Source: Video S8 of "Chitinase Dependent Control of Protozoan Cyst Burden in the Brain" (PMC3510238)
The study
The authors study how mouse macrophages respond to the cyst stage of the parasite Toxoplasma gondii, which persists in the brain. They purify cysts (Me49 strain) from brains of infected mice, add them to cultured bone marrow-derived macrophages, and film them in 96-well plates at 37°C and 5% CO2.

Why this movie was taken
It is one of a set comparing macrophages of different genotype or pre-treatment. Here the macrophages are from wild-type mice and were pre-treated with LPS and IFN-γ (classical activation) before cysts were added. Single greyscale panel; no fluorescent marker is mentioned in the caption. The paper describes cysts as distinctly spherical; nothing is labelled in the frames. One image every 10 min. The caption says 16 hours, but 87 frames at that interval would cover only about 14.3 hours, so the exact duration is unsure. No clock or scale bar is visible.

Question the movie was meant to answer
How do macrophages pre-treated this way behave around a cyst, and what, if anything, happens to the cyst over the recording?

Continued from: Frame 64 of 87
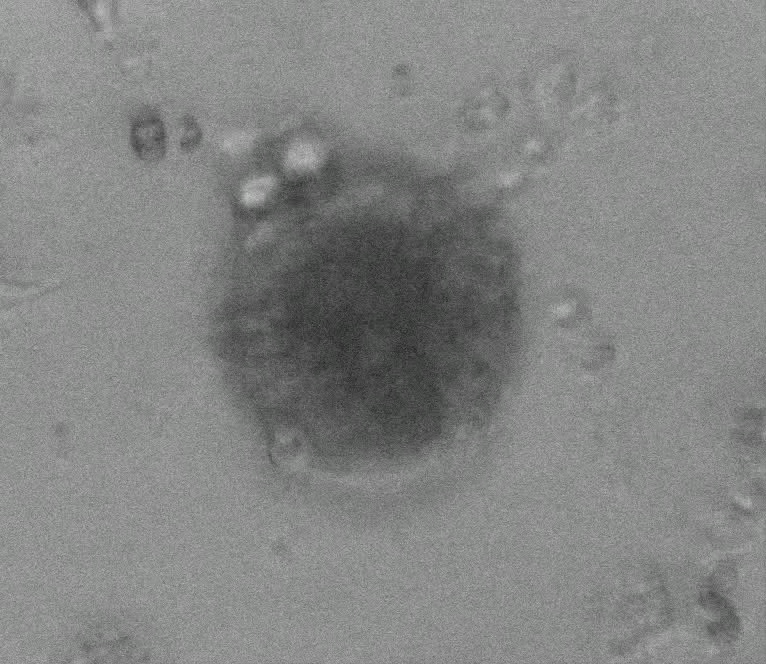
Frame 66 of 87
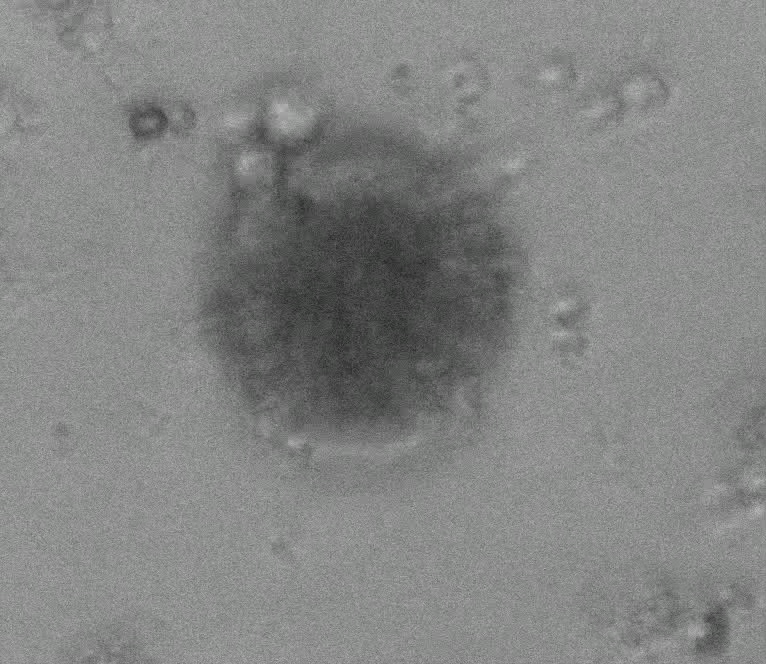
The upper macrophage coat has probably regained traction and is pulling the cyst. After barely moving for 10 minutes, the cyst shifts by roughly a twelfth of its diameter toward its upper-left coat in the next 10, while small landmarks on the dish stay put. The largest refractile body there rises further than the cyst does, and a dark line now runs from the coat toward the core. That fits attached cells stretching and contracting, though pushing from below or cyst rolling remains possible. A faint strand also links the small bodies beside the coat toward a cell farther out; it may be a process, but whether it bears load is unclear.

Contact at the right shoulder does not consolidate: the granular group separates and moves outward, leaving one refractile body at the wall, so the process I suggested was at most a brief probe. The paired bodies off the right flank draw together without following the cyst, so they are probably not attached.

The pale zone under the upper margin widens, through spreading coat or cyst tilt, but the dense core persists without obvious rupture.

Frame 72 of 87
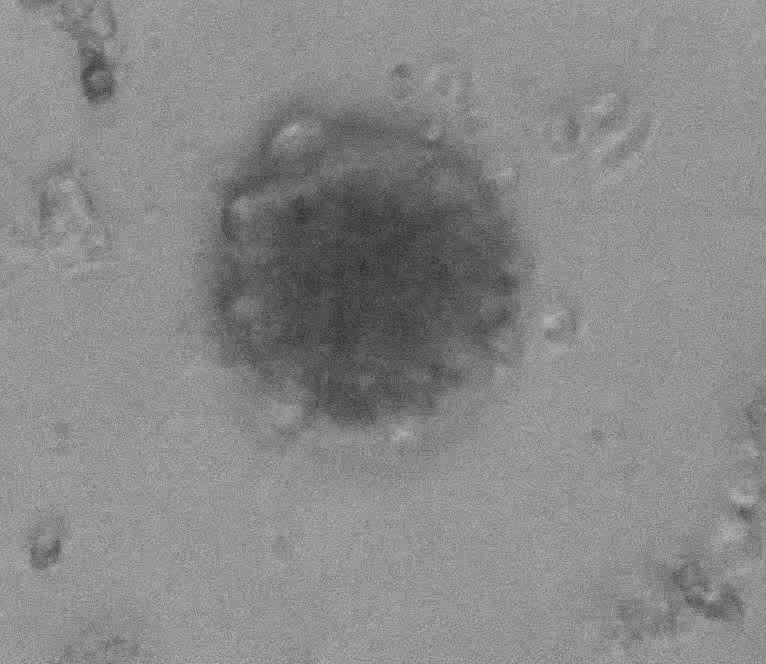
The upper macrophage coat keeps pulling, then gives way and flattens. The cyst edges further up by about a twentieth of its diameter over the first 30 minutes, slips most of that back in the next 10 and then nearly stops, so the extra pull does not last. Over the same 20-40 minutes, the protruding bodies at the upper left sink into a smoother, dark-edged contour. Cells respreading as tension falls would fit this, and it argues against those bodies being parasites spilling freely, though a focus change may contribute.

The dark ring-shaped body beside the coat does not join. It lingers for about 40 minutes, briefly meets a thin, angular sheet, then moves away to the tip of a process from a more distant cell. This favours a body carried by barely visible macrophages over a small cell migrating alone.

Small bodies shift along the lower margin, where the pale crescent breaks into mottling and the core's edge becomes more ragged. Coat rearrangement seems likeliest, but local content loss remains possible. The dense core persists without obvious rupture.

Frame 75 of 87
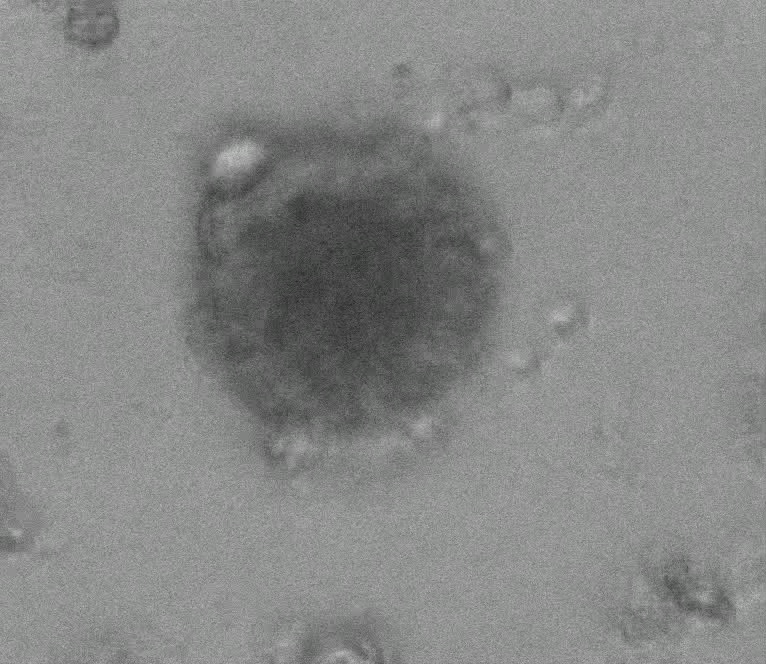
The upper macrophage coat is probably being reorganised, and the cyst is tugged back and forth with it. The cyst drops by about a thirteenth of its diameter in the first 10 minutes, rises almost as far in the next 10, then moves by a similar amount toward its left flank in the last 10, while small dish landmarks stay put. Three reversals in half an hour fit a grip that slips, catches and then pulls sideways better than steady settling, though cyst rolling or drift remains possible. The upper-left refractile body brightens early and travels further than the cyst, and dark-edged material stretches along the left flank, leaving an angular shoulder, as if cells there were crawling and pulling.

At the upper right, scattered granular bodies draw together over 20-30 minutes into a row ending near the wall, probably a macrophage process or thin cell reaching back, though contact is uncertain. On the opposite flank the angular sheet leaves, and a cell approaching from below rounds up and withdraws without contact.

A small body on the lower right separates as the cyst moves away. The core's border looks paler and more mottled; coat rearrangement, defocus or local content loss could explain this, but there is no obvious rupture.

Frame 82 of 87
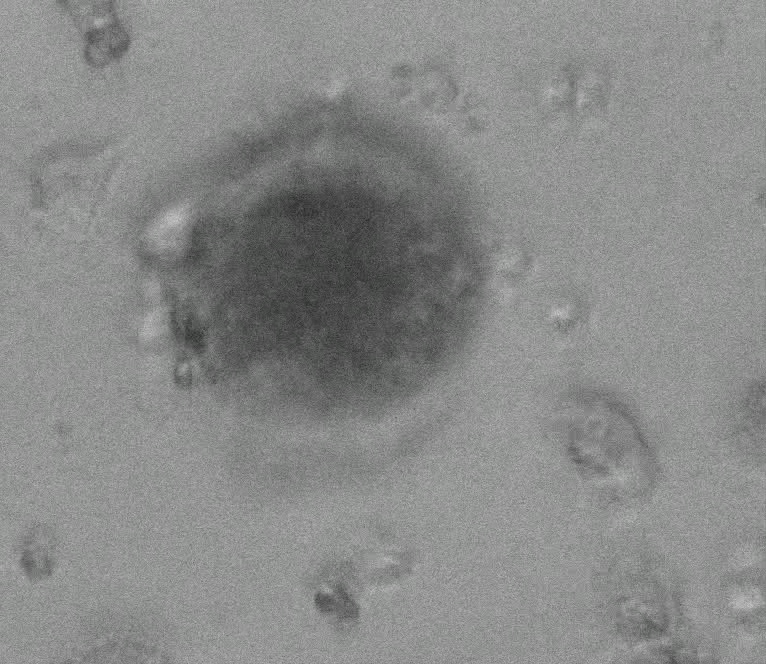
The attached macrophages are probably turning the cyst as they remodel their coat. Over the first 40 minutes, the bright body slides from the upper left down the left flank, a small refractile dot crosses the top, and a body on the right climbs along the wall, by about 23-29 degrees in the same sense. The mottling of the core itself turns the same way by roughly 20 degrees in the first 30 minutes, then holds still, so cells crawling over a fixed cyst would not explain everything. The cyst also moves left by about a twelfth of its diameter in those 30 minutes, toward the side where the coat is bunching, while dish landmarks stay put. A one-sided pull at the rim could both drag and roll it.

For the last 30 minutes the turning stops. Dark granules and a small ring-shaped body then emerge on the left flank in the final 10; macrophage contents seem likelier than parasites, but limited leakage cannot be excluded. Below, mottling gives way to a smooth pale crescent within the first 10 minutes, which weakens my suggestion of local content loss there.

The upper-right row disperses, so that contact did not consolidate. A macrophage from below stretches toward the cyst, then rounds forward within 10 minutes, still short of the wall. The dense core persists without obvious rupture.

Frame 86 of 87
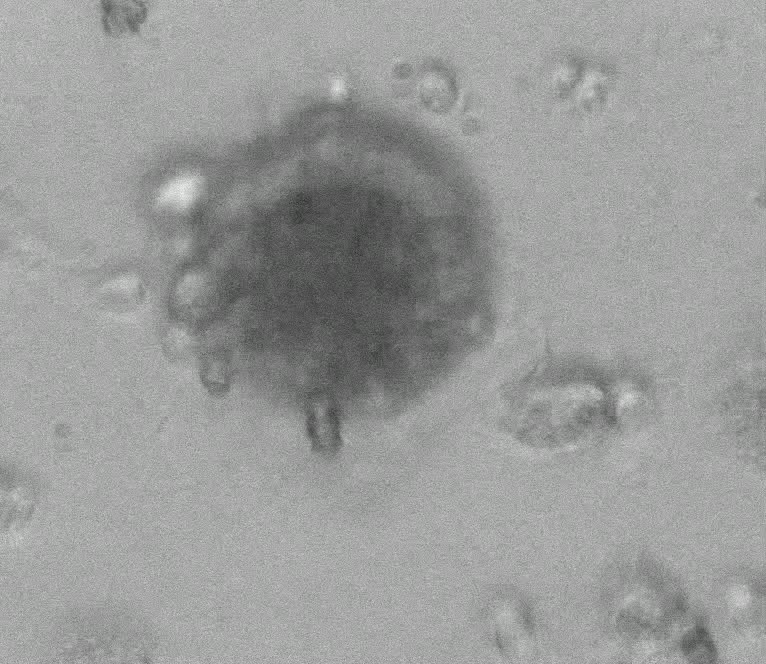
Macrophages converge on the cyst late in this interval, reaching for it from three sides. The compact cell below stays put for 10 minutes, then crawls upward along an indirect path and meets the lower margin within the last 10. From the lower right, a macrophage elongates, rounds up, then stretches toward the wall behind a thin, angular sheet, probably a lamellipodium. A spindle-shaped cell with a trailing process also nears the left flank. Earlier probes were brief, so lasting recruitment remains unproven.

On that flank, dark granules give way to a row of rounded bodies. The upper bright body moves up while the lowest shifts the opposite way around the wall, so the coat is now spreading rather than turning with the cyst. The row stays at the wall, favouring cell bodies or blebs over escaping parasites.

The pale lower crescent vanishes as landmarks sharpen, so it was probably largely defocus and weak evidence about coat or contents. The core's edge looks patchier, leaving local loss possible, but no obvious rupture is visible after about 14 hours.

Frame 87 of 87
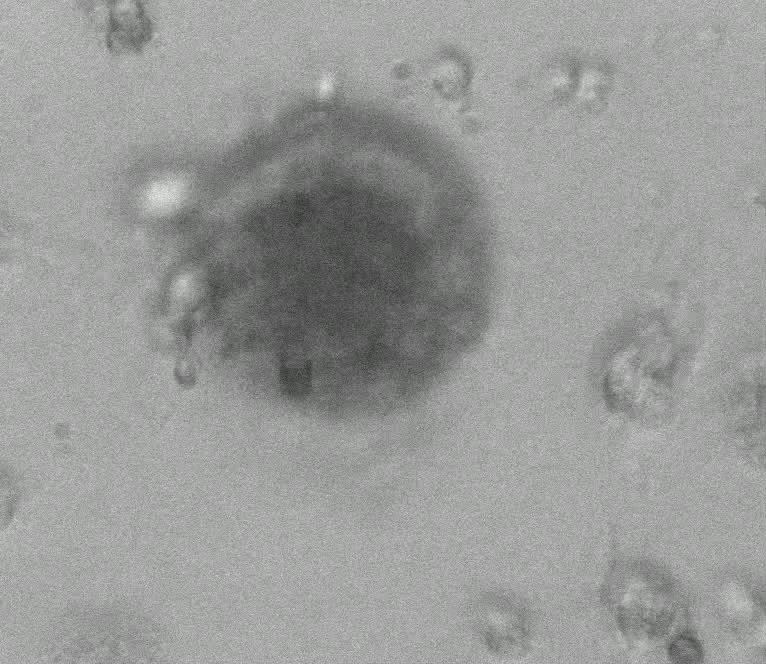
Only one of the three converging macrophages clearly follows through. The compact cell below moves up past the margin and now overlaps the cyst as a dark body, so it has probably crawled over or under the wall; one image cannot show whether it is engulfing anything. The lower-right macrophage has pulled in its sheet and sits farther out as a rounded granular cell, another brief probe, so the convergence I described was partly transient. The spindle-shaped cell on the left is no longer distinct, having either merged with the coat or left.

The left coat is still remodelling: its upper bright body and lowest small ring shift outward while the cyst stays in place, as if processes were stretching away from the wall.

The cyst ends at similar size, with a dense core and no obvious rupture. Over about 14 hours, these primed macrophages repeatedly touched and probably pulled and turned it, but did not visibly destroy it. Bradyzoite viability and small leaks remain untested.

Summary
Classically activated macrophages meet a *Toxoplasma* cyst too large for one cell to engulf easily, so they handle it mainly from outside. Cell material lies at the wall from the start. At about 1.7 h the cyst jumps a tenth of its diameter while dish landmarks stay put. By about 3.5 h a macrophage has spread on the upper margin, and at 3.7 h the cyst jumps an eighth. Similar shifts and partial returns follow, notably at 7.5-8.5 h and 10.8-12.3 h. They fit attached cells gripping, contracting and loosening. A large macrophage reaches the lower right at about 6 h and may flatten there, whereas many other contacts are brief. Between 12.3 and 13 h the cyst turns by about 20 degrees with its coat, then stops. At 14.3 h it remains similar in size, with rounded bodies at its left flank and a small cell that has moved in from below to overlap its edge; whether that cell is attached is unknown.

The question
The movie answers partly. Primed macrophages touch the cyst, some apparently adhere, and the attached material probably pulls and turns it, but recruitment is selective and many contacts fail (frames 10-11, 22-23, 36-39, 46-54, 66 and 72-87). The cyst is not visibly destroyed: frames 1, 25, 51, 66 and 87 show similar size, a dense core and no obvious mass release of parasites. In a companion movie, untreated wild-type macrophages pile onto a cyst and its spherical outline is lost by about 10 h, so LPS and IFN-γ may leave the cells less able to break a cyst. Each movie shows one cyst, and cell numbers and starting coverage differ, so this comparison is only suggestive. Small leaks, wall thinning, bradyzoite death and later damage cannot be judged.

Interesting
1. The cyst jumps and then slips back, suggesting intermittent macrophage traction that might stress the wall. Nine of the 86 intervals show moves of more than 6% of its diameter, whereas a cyst filmed without macrophages, though smaller, moves no more than about 4% per interval once settled. I am confident that it moves, moderately so that cells cause it. Traction force microscopy, myosin II inhibition with blebbistatin and similarly sized inert beads could separate pulling from drift.

2. Several surface bodies turn 23-29 degrees in the same sense (frames 75-79), and the mottling of the core turns with them by about 20 degrees, so macrophages may rotate the cyst and expose fresh wall. My confidence is moderate, because the mottling could include overlying cells. Patches of fluorescent lectin on the wall, imaged in three dimensions with labelled macrophages, would test this.

3. The core slowly pales: light through its centre rises from about 40% to 50% of background, and a broad uneven zone separates it from the outer edge. A cyst without macrophages pales too, so focus drift or change after purification may suffice; a macrophage coat or thinning contents remain possible. My confidence in any one is low. Confocal imaging of fluorescent bradyzoites, stained wall and macrophage membranes would resolve it; a dead-cell dye and regrowth assays would test survival.

